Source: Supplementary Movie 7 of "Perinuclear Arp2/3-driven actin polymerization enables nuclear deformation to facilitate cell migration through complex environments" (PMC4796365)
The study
The authors ask how fast-moving immune cells, mainly mouse dendritic cells in microfabricated channels with narrow constrictions, get their nucleus through small gaps, and what the actin cytoskeleton does in this.

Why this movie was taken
It looks at migrating cells in a living animal rather than in channels. Myeloid cells are filmed in a live transgenic medaka fish, 9 days post fertilization, after wounding of the tail. They express RFP-LifeAct (actin filaments, shown in green) and H2B-CFP (chromatin, shown in red). After a title card, the last frame shows a merged image on top and H2B-CFP alone in grey below. The movie presents two example cells; whether they appear in sequence is not stated. White arrows were added by the authors. Spinning disk confocal, 40x, 1 µm z-steps, an image every 15-18 s. Clock in hours:minutes:seconds; it may restart between cells. Scale bar 10 µm.

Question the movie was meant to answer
In myeloid cells migrating in live tissue, where is actin found over time, and does its distribution bear any relation to the shape of the nucleus?

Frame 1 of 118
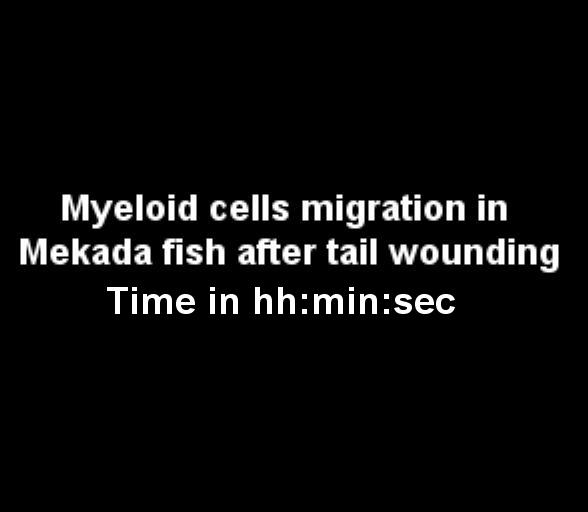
Myeloid cells, the neutrophils and macrophages of innate immunity, leave their resting sites when a fish's tail is cut and crawl through the tissue toward the damage, drawn in other fish wound studies by signals such as hydrogen peroxide and chemokines. On the way they must fit between other cells and matrix fibres. The cytoplasm deforms easily, but the nucleus is the largest and stiffest part and usually limits passage through a small gap. Actin can help in several ways: branched, Arp2/3-nucleated networks push the front outward, cortical actomyosin contracts the rear, and a network assembled beside the nucleus could squeeze or deform it locally. Here LifeAct reports where filaments are concentrated and H2B reports the outline of the chromatin, so the movie can test whether actin gathers where the nucleus narrows, or stays at the front or rear whatever the nuclear shape. Co-localization alone would not show that actin causes the deformation, since a thin, crowded stretch of cell could also concentrate signal.

No cell is visible yet: this opening card only states that myeloid cells are migrating in medaka (spelled "Mekada") after tail wounding, so their polarity, actin distribution and nuclear shape remain unknown.

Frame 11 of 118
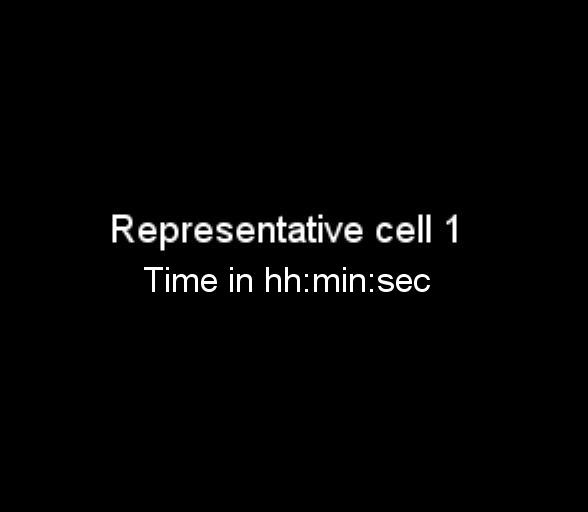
No myeloid cell has come into view yet, so nothing can be said about where its actin sits or how its nucleus is shaped. This second card announces "Representative cell 1", which suggests that the two example cells are shown one after the other, each probably with its own clock.

Following a single cell matters for the biology. Myeloid cells moving through tissue typically reorganize their actin within tens of seconds, so the informative comparison is within one cell: whether LifeAct rises beside the nucleus before, during or after H2B shows it narrowing, and whether it falls again once the nucleus rounds up. At one image every 15-18 s, an order of events faster than that would be missed. The cell was also chosen by the authors, so it can show that a pattern occurs, not how often.

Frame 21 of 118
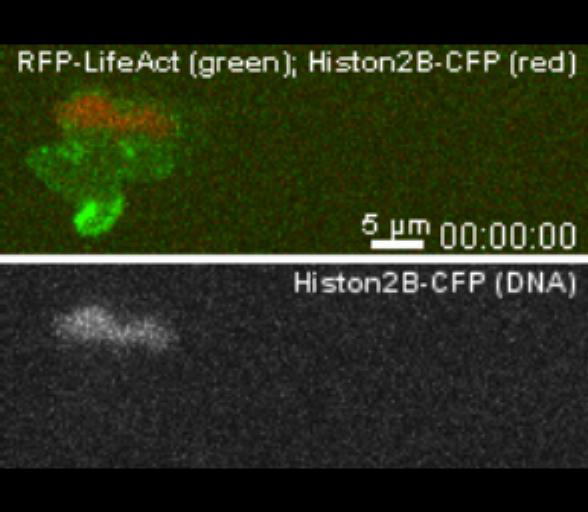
The first myeloid cell keeps its densest actin well away from its nucleus as its clock starts. LifeAct is brightest in a rounded, cup-like end about 5 µm across, on the far side of the cell body from the chromatin. The cell body between them spreads into broad lobes with weaker LifeAct and a few small foci, and only a faint signal borders the nucleus.

The H2B signal is already stretched to roughly 12 µm, with a shallow waist between two unequal masses. Squeezing by the surroundings could produce this shape, but so could a naturally lobed nucleus, as in many neutrophils. No strong actin accumulation marks the waist, so at this moment actin density and nuclear narrowing do not coincide.

The actin-rich end might be a contractile rear, a protruding front or even a phagocytic cup. A single time point cannot tell which, because the direction of travel is still unknown.

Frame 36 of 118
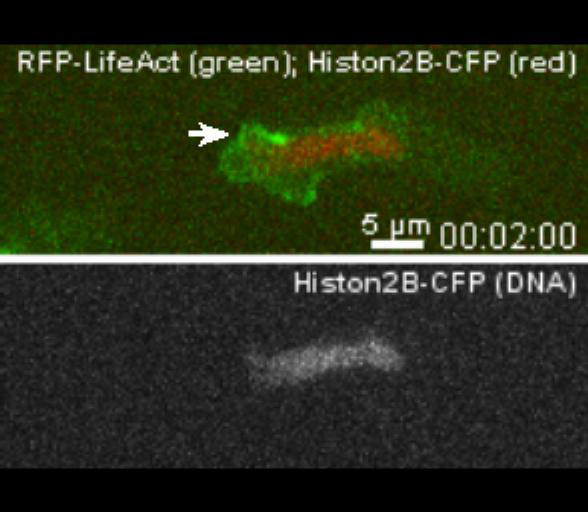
The myeloid cell crawls about 20 µm in two minutes, changing its nuclear shape as it goes, and actin now gathers beside the nucleus. The earlier actin-dense end was the rear: it retracts toward the nucleus, caps its trailing side by 0:24 and has largely dispersed by 0:48, while a broad lobe leads.

By 0:40 the nucleus has compacted, which argues against a fixed lobed shape, and a LifeAct focus already lies about 4 µm ahead of it. From 1:04 to 1:36 the nucleus folds into a hook around a second focus, then narrows at one arm between the pair. Each focus stays within about 1 µm of its place in the tissue while chromatin moves past, but the pair spreads from about 2.4 to 4 µm apart by 1:52. By 2:00 the nucleus is drawn out to about 15 µm, with one focus still beside its trailing part.

Actin near the nucleus therefore coincides with narrowing here. Foci that part as the nucleus passes do not look like a tightening ring. Local filaments may still press on the nucleus, but actin pushing the surroundings outward, or cortex crowding around an obstacle, could look similar.

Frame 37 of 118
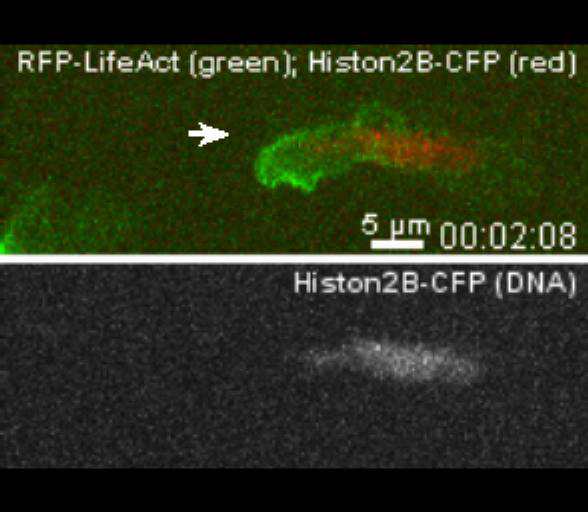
The nucleus slips forward out of the rear of the cell, and the actin focus beside it disappears as it leaves. The chromatin advances about 6-7 µm in 8 s by the movie's clock, while the cell's rear edge follows by only about 3 µm. The main chromatin mass now lies toward the front, trailing a thin, faint tail.

LifeAct now outlines the rear as a continuous rim, densest along a ragged edge that includes the side projection. That projection's tip barely moves in the tissue as the rear closes up to it, so it may be snagged or adhering. Actomyosin contraction of this rear cortex could push the nucleus ahead, but release from a tight spot or pulling from the front would also fit.

The focus's loss links it to the nucleus's passage, although its actin could simply have joined the rear rim. Only weak LifeAct flanks the thin chromatin tail, so narrowing does not always require a dense focus alongside.

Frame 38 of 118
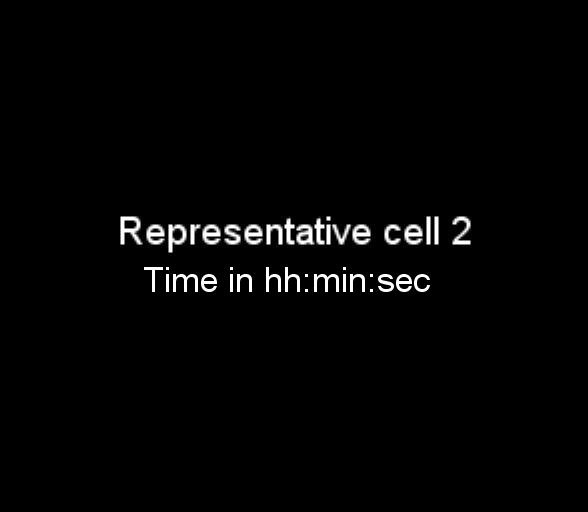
The first myeloid cell's record ends here and a card introduces the second, confirming that the cells are shown in sequence; no new biology is visible. The first cell was last seen with its nucleus still stretched and trailing a thin chromatin tail, so whether it rounded up again, as a nucleus released from a tight spot might, remains unknown.

That cell leaves two actin patterns to test: transient foci beside the nucleus as it bent and narrowed, and a dense rear rim once the nucleus had moved forward. If the second cell also gathers LifeAct beside a narrowing nucleus and loses it after passage, local actin assembly in response to confinement becomes more likely, though still not shown to be the cause.

One caution on rates: the first clock advanced 8 s per image, against a stated 15-18 s, so the true speeds may be about half those I gave.

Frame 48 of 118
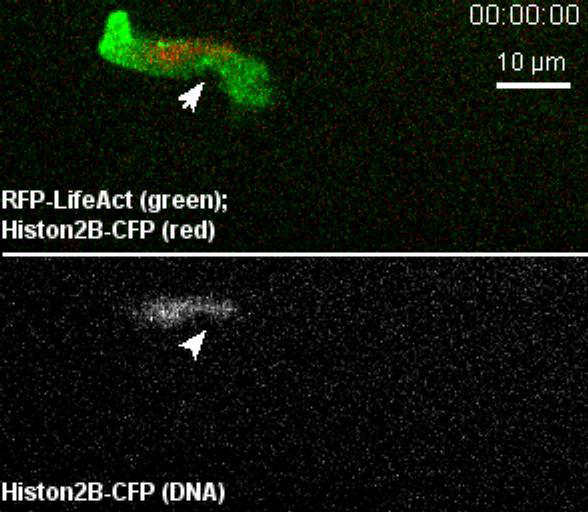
The second myeloid cell is bent around a notch in its side as its clock starts, and its nucleus narrows at the same place. Its chromatin extends about 13 µm along a cell roughly 23 µm long, with a thicker mass on one side and a thinner arm passing the notch, pressed toward the opposite edge. A modest LifeAct patch lines the notch, where the authors' arrow points, so actin and nuclear narrowing coincide here too.

The densest actin, however, fills a blunt projection at the end nearer the thicker chromatin mass, while the far end is a broad lobe with moderate, diffuse LifeAct. If this cell travels as the first did, with a broad lobe leading, the projection is probably a contracting rear and the thin arm has entered the narrow region first. The direction is not yet shown, though.

An unlabelled neighbouring cell or fibre could indent the cell at the notch, or local actin could pinch it; one time point cannot separate these.

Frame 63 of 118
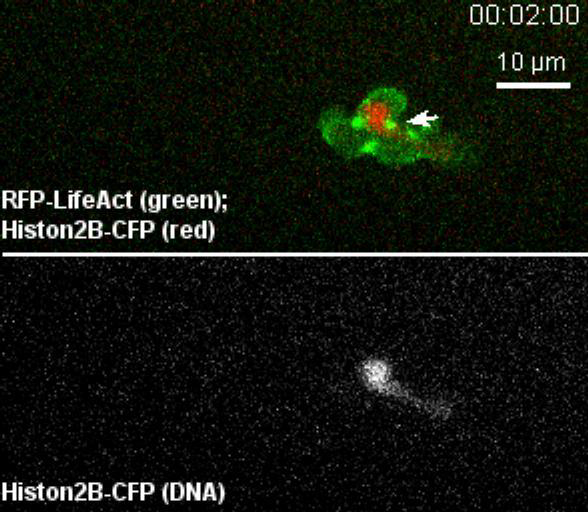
The second myeloid cell's direction is now clear: its actin-dense projection was the rear, trailing as the nucleus moved toward the broad front. By 0:08 most of the chromatin has already passed the notch, and LifeAct there has brightened strongly beside its trailing end. The nucleus covers about 20 µm in the first 40 s of clock time, bending and then compacting, and slows sharply as the front splits into lobes. By 0:56 it lies across two branches, and at 1:20 it forms a V, as if the cell were straddling an unseen obstacle. Leukocytes elsewhere also probe several paths at once (PMC7265309).

LifeAct at the rear falls by about half as the cell slows; in myeloid cells of wounded medaka, rear actin is known to build up during bursts of speed (PMC4197085). From 1:36 compact foci strengthen around the nucleus, behind the chromatin and in the cleft between its two masses. By 2:00 two of them, about 4.5 µm apart, flank the neck between a rounded mass, about 4 µm wide, and a thin strand reaching forward along the other branch.

Actin thus concentrates beside nuclear narrowing again, but the nucleus forked when only a weak focus marked the cleft. The later foci may deepen the constriction rather than start it, or gather where the cortex folds around an obstacle.

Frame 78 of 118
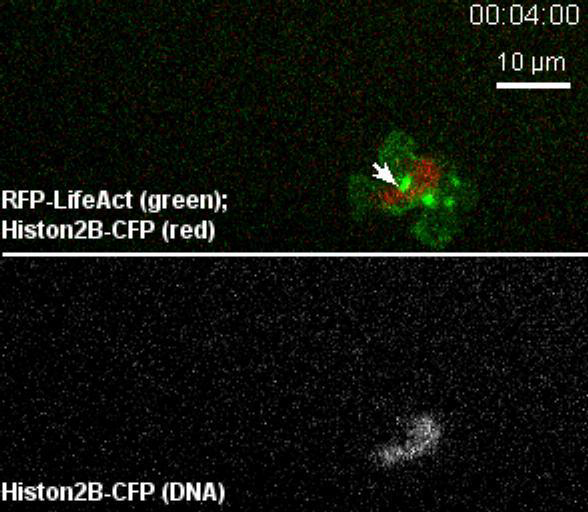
The second myeloid cell abandons one path and reroutes its nucleus into another, with actin foci in place before the nucleus arrives. By 2:16 the rounded chromatin mass has fed through the neck between the foci into its forward strand, and at 2:40 it is an even rod about 14 µm long. The two foci have held their place since 1:36; they dim from about 2:24 but still flank the rod's trailing end at 2:40, and are lost by 3:04. As in the first cell, actin beside the nucleus fades after passage, and most of the thin rod keeps its shape without dense foci alongside.

The cell meanwhile extends a side lobe, with two compact foci about 3 µm apart near its base by 3:04. The chromatin withdraws from the old branch, compacts into a hook, and by 3:36 bends between these nearly stationary foci. By 4:00 one of them has faded, and the other, paired with a focus that appeared at 3:44, flanks the waist of a curved nucleus, while lobes radiate in several directions.

Here actin precedes the bend, unlike at the earlier fork. That suits local assembly preparing or squeezing the passage, though foci fixed in the tissue could equally mark an unseen obstacle or adhesion around which the nucleus folds.

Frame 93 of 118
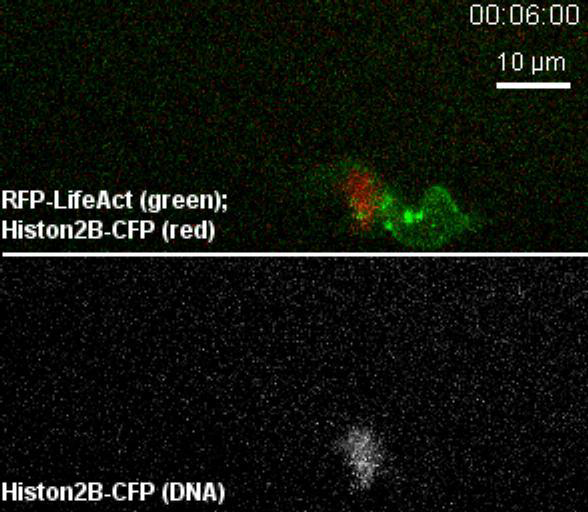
The second myeloid cell threads its nucleus between two actin foci, the clearest match yet between actin and nuclear narrowing. By 4:24 the chromatin has compacted beside a pair of foci about 3.3 µm apart. A thin tip enters between them by 4:40, and at 4:56 the nucleus is an hourglass with its waist exactly there. By 5:20 it is a thin rod with its leading end bending sideways, the foci still flanking it but now about 4.7 µm apart.

Then the nucleus turns. At 5:44 it is a dumbbell, with bright LifeAct along the thin bridge, and within 16 s its trailing mass clears to give a broader body about 9 µm long.

Actin again precedes passage, and the foci shift by no more than about 2 µm while chromatin moves through, as expected of a network assembled at a narrow site. The pair spreads as the nucleus enters, so it does not close like a purse-string; it may yield while pressing on the nucleus, or push the surroundings apart, as actin ahead of the nucleus does in confined dendritic cells (PMC12307229). A fixed tissue gap folding the cortex remains possible. Unlike earlier, one of the pair outlasts passage and, with a newer focus, marks the neck ahead of the rounded rear lobe at 6:00, so loss does not always follow promptly.

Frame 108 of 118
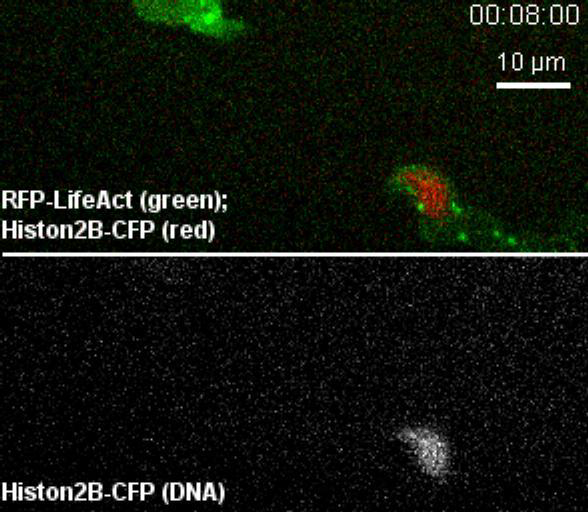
The second myeloid cell reverses: its rear lobe becomes the new front, and the nucleus turns back toward it. Until about 6:40 the chromatin stays as two joined masses near the old front. A LifeAct focus appears in the cleft between them at 6:24 and brightens until 6:56, holding its place as the masses merge, while the bright actin marking the lobe's neck dims. The body then spreads and extends a slender process, and the nucleus travels roughly 11 µm from 6:40 to 8:00.

At 7:04 two LifeAct foci about 4 µm apart already lie ahead of the compacted chromatin. By 7:20 a thin chromatin tip enters between them, and at 7:36 the nucleus arches over the farther focus, which has hardly moved. Actin again precedes nuclear bending, which fits local assembly at a tight place, though a fixed obstacle folding the cortex would fit too. By 8:00 foci flank the leading end of a still-broad nucleus and dot the process ahead, so foci can be present where the nucleus is not narrowed.

A neighbouring cell enters with dense LifeAct trailing its nucleus, while this cell shows mainly foci and a thin rear rim, so the actin-dense rear recurs in another cell but is not always present.

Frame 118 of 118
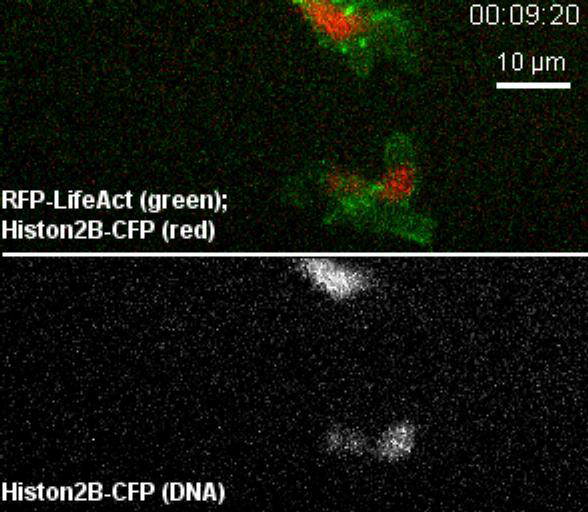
The second myeloid cell turns away from its process and pulls its nucleus around an actin focus that was already in place. At 8:16 the chromatin is compact. By 8:24 an arm hooks around the focus on its inner side, and at 8:40 it forms a U with its thin bend between that focus and another about 3 µm away. Both foci brighten and stay nearly still until 9:04 while chromatin passes between them, their spacing growing slightly to 3.5 µm. By 9:20 the trailing mass has cleared and the foci are gone, the process has shortened to a blunt tail, and the nucleus is a dumbbell facing a new lobe.

One of the foci that flanked the broad nucleus at 8:00 thus marked the site of this bend in advance, though those in the process never did.

Both cells thus repeatedly concentrate actin beside a deforming nucleus, often beforehand, and usually lose it after passage. This fits transient local assembly acting at narrow sites, whether it squeezes the nucleus or pushes the surroundings aside, but without actin perturbation or visible tissue boundaries, cause remains unproven.

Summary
Two myeloid cells crawl through wounded fish tissue, repeatedly remodelling their actin and bending a highly deformable nucleus. The first cell (clock 0:00-2:08) begins with its densest actin in a retracting rear, away from an already stretched nucleus. From 1:04 to 1:36 the nucleus hooks and narrows between compact LifeAct foci; one remains beside its trailing part at 2:00 and disappears as the nucleus slips forward.

The second cell begins with an actin-dense rear and an indented, narrowed nucleus. It moves toward its broad front, then its nucleus forks at about 0:56 and is rerouted through side lobes. Foci stay nearly still while chromatin passes between them, notably at 1:36-2:16, 3:36-4:00 and 4:40-5:20. After 6:40 the cell reverses, then turns again, folding its nucleus between foci at 8:40-9:04. By 9:20 these are gone. Branched actin assembly, cortical contraction or tissue obstacles could each contribute. The clock advances 8 s per image against a stated 15-18 s, so durations may be underestimated.

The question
Actin occurs in a rear pool, in weaker lobes and in transient foci beside the nucleus, and these foci often coincide with bending or narrowing. The movie answers this partly: the spatial relation is clear in both chosen cells, but its cause is not. Frames 36, 48 and 78 show actin beside deformed chromatin; the runs leading to frames 93, 108 and 118 show foci before nuclear entry. The relation is not strict: frames 21 and 37 show narrowing without a dense adjacent focus, the fork preceded strong foci, and at frame 118 the dumbbell's neck has only weak LifeAct. Tissue boundaries are invisible, and two selected cells cannot give frequency.

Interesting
First, foci form ahead of the nucleus and nearly hold position as it passes, yet pairs of foci often spread: 2.4 to 4 µm in the first cell, 3.3 to 4.7 µm at 4:24-5:20. They do not close like a ring. Actin may press on the nucleus while yielding, or push the surroundings outward, as it does ahead of the nucleus in confined dendritic cells (PMC12307229). I am fairly sure of the order and spreading, unsure of the cause; label matrix and neighbouring cells, and inhibit Arp2/3 or myosin acutely.

Second, the nucleus enters two branches, then withdraws from one (0:56-2:40). It may help choose a path, as leukocyte nuclei act as gauges of pore size elsewhere (PMC7265309, PMC12307229). The fork is clear, the role speculative; forked channels with unequal widths, using cells with softened or stiffened nuclei, could test it.

Third, the second cell's rear actin falls by about half as it slows and perinuclear foci strengthen (0:48-1:52). Competition between pools is possible, but rear actin in wounded medaka also rises and falls with speed, over about 2-3 minutes (PMC4197085), and whole-cell signal drops too, by roughly a quarter. I have low confidence in competition; measure total LifeAct in three dimensions, and dissolve one pool locally to see whether the other grows.

